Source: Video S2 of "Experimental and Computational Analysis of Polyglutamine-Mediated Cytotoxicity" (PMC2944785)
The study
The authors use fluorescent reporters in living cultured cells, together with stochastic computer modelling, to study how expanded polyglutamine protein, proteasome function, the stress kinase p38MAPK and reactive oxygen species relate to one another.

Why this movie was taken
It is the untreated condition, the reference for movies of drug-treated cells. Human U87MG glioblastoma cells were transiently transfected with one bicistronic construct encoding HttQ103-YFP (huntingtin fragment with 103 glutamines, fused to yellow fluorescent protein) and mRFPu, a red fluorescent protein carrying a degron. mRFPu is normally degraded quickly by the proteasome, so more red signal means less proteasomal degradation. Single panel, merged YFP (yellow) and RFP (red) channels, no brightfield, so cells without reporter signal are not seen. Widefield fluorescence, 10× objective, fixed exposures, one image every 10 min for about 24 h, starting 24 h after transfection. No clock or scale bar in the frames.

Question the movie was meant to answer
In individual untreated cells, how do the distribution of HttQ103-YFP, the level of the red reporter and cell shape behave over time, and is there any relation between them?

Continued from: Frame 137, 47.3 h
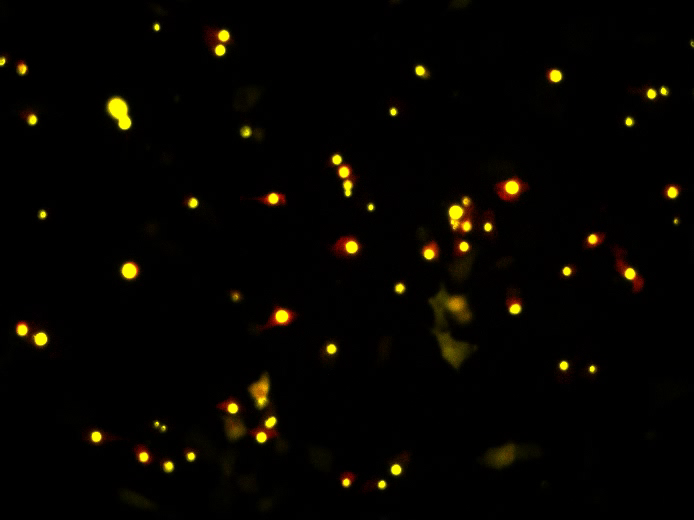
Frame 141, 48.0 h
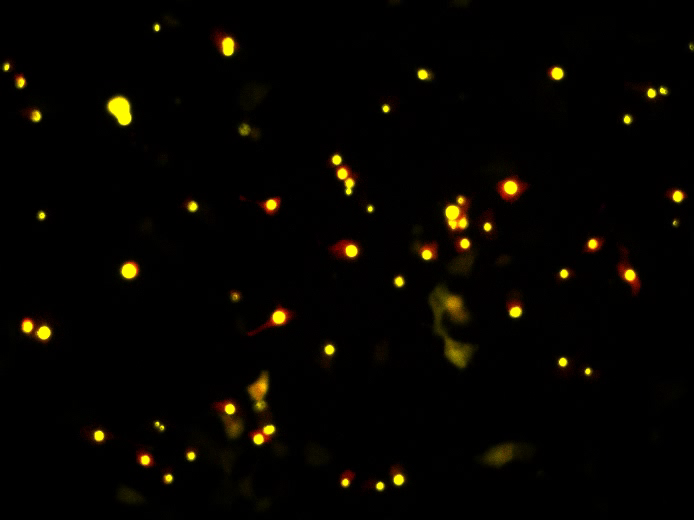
No cell clearly converts as the movie ends, and a few cells have kept HttQ103-YFP soluble for the full 24 hours, which suits rare, cell-by-cell nucleation. The flat diffuse cells near the centre stay joined by a thin arm while the lower one draws in its corners. The formerly rounded cell beside them remains as two diffuse lobes, so it dies or divides without having made a visible inclusion.

Cells with inclusions still remodel. One left of centre sharpens a long mRFPu-filled tail from about 47.7 h, and another thins its rear process. Inclusions therefore do not stop cell movement, and much mRFPu remains free in the cytoplasm. The two foci near the upper left come into contact, as other pairs have done.

The low expresser's spot keeps sharpening without gaining total YFP, so concentration in a shrinking or dying cell remains as likely as aggregation. Another dim focus above it, in the probably dying cell, fades and becomes patchy.

Across the movie, neither brightness nor shape reliably predicts aggregation. mRFPu is unmasked, not raised, when YFP clears, but many inclusion-bearing cells then gain it for hours: the former bright spindle cell ends with about 2.5 times its level at 27.9 h. Because HttQ103-YFP inclusions also keep growing, ongoing synthesis could explain this as well as slowed proteasomal degradation.

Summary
Each glioblastoma cell makes aggregation-prone HttQ103-YFP and the proteasome substrate mRFPu from one transcript. At 24.0 h most cells hold HttQ103-YFP in soluble form and only a few have inclusions. Cells then convert one by one. A long, variable wait, probably for rare nucleation, ends in rapid growth that drains the soluble pool: within about ten minutes in several bright cells (27.3, 33.9 and 44.2 h), and about half an hour in dimmer ones (31.5 h onward). Conversions are most frequent from about 27 to 34 h, then sporadic, with a group of dim cells converting around 41 h. By 48.0 h the field holds over fifty inclusions, and about a dozen mostly dim cells remain diffuse. Inclusion size broadly follows the earlier soluble signal, and most inclusions keep growing. Many cells crawl and remodel for hours after aggregating, so aggregation does not kill them promptly, although one probably dies (36.9 h) and another inclusion fades early (25.4 to 27 h).

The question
The movie answers much of it. HttQ103-YFP goes from diffuse to focal in most cells (24.0, 32.4 and 48.0 h). As YFP clears, the red in excess of YFP does not jump (27.1 versus 27.6 h), so the sudden red is unmasking. Afterwards mRFPu truly rises in many cells, by about 2.5-fold in one (27.9 to 48.0 h) and fourfold in another (29.5 to 48.0 h), but not in the reddest cell or most dim ones. A cell diffuse throughout shows no rise. Since inclusions also grow, synthesis may drive this; slowed degradation is possible but unproved. Elsewhere, aggregate formation has been linked to proteasome recovery (PMC4179678). Before aggregation, mRFPu and YFP can climb together (42.7 to 44.1 h), so no earlier fall in degradation is shown. Shape has no consistent relation: some cells round first (37.7 h, converting at 42.0 h), others convert while extended (27.4 h), and others reshape yet stay diffuse.

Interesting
1. The reddest cell stays drained of YFP from 28.6 to 48.0 h while its inclusion enlarges. The inclusion may be a lasting sink that captures new huntingtin. I am fairly confident. Bleaching the inclusion and following YFP recovery, with and without cycloheximide, would test this and also show whether mRFPu turnover has slowed.

2. Some cells build up much soluble HttQ103-YFP before nucleating: one starts dim and converts only at 33.9 h as the brightest cell, and the broad cell near the lower edge is still diffuse at 48.0 h. They may be lucky, or chaperones may delay nucleation; in Neuro2a cells extra hsp40 suppressed inclusions (PMC3873573). Confidence in a protective state is low. Waiting times fitted against unsaturated YFP, plus a chaperone reporter, would distinguish these.

3. Foci from neighbouring cells, or within one cell, touch and later separate (36.9 to 40.3 h). This suggests solid inclusions that do not fuse. I am moderately confident, but overlapping cells could mislead. Confocal imaging with a membrane marker, plus bleaching within foci, would test it.

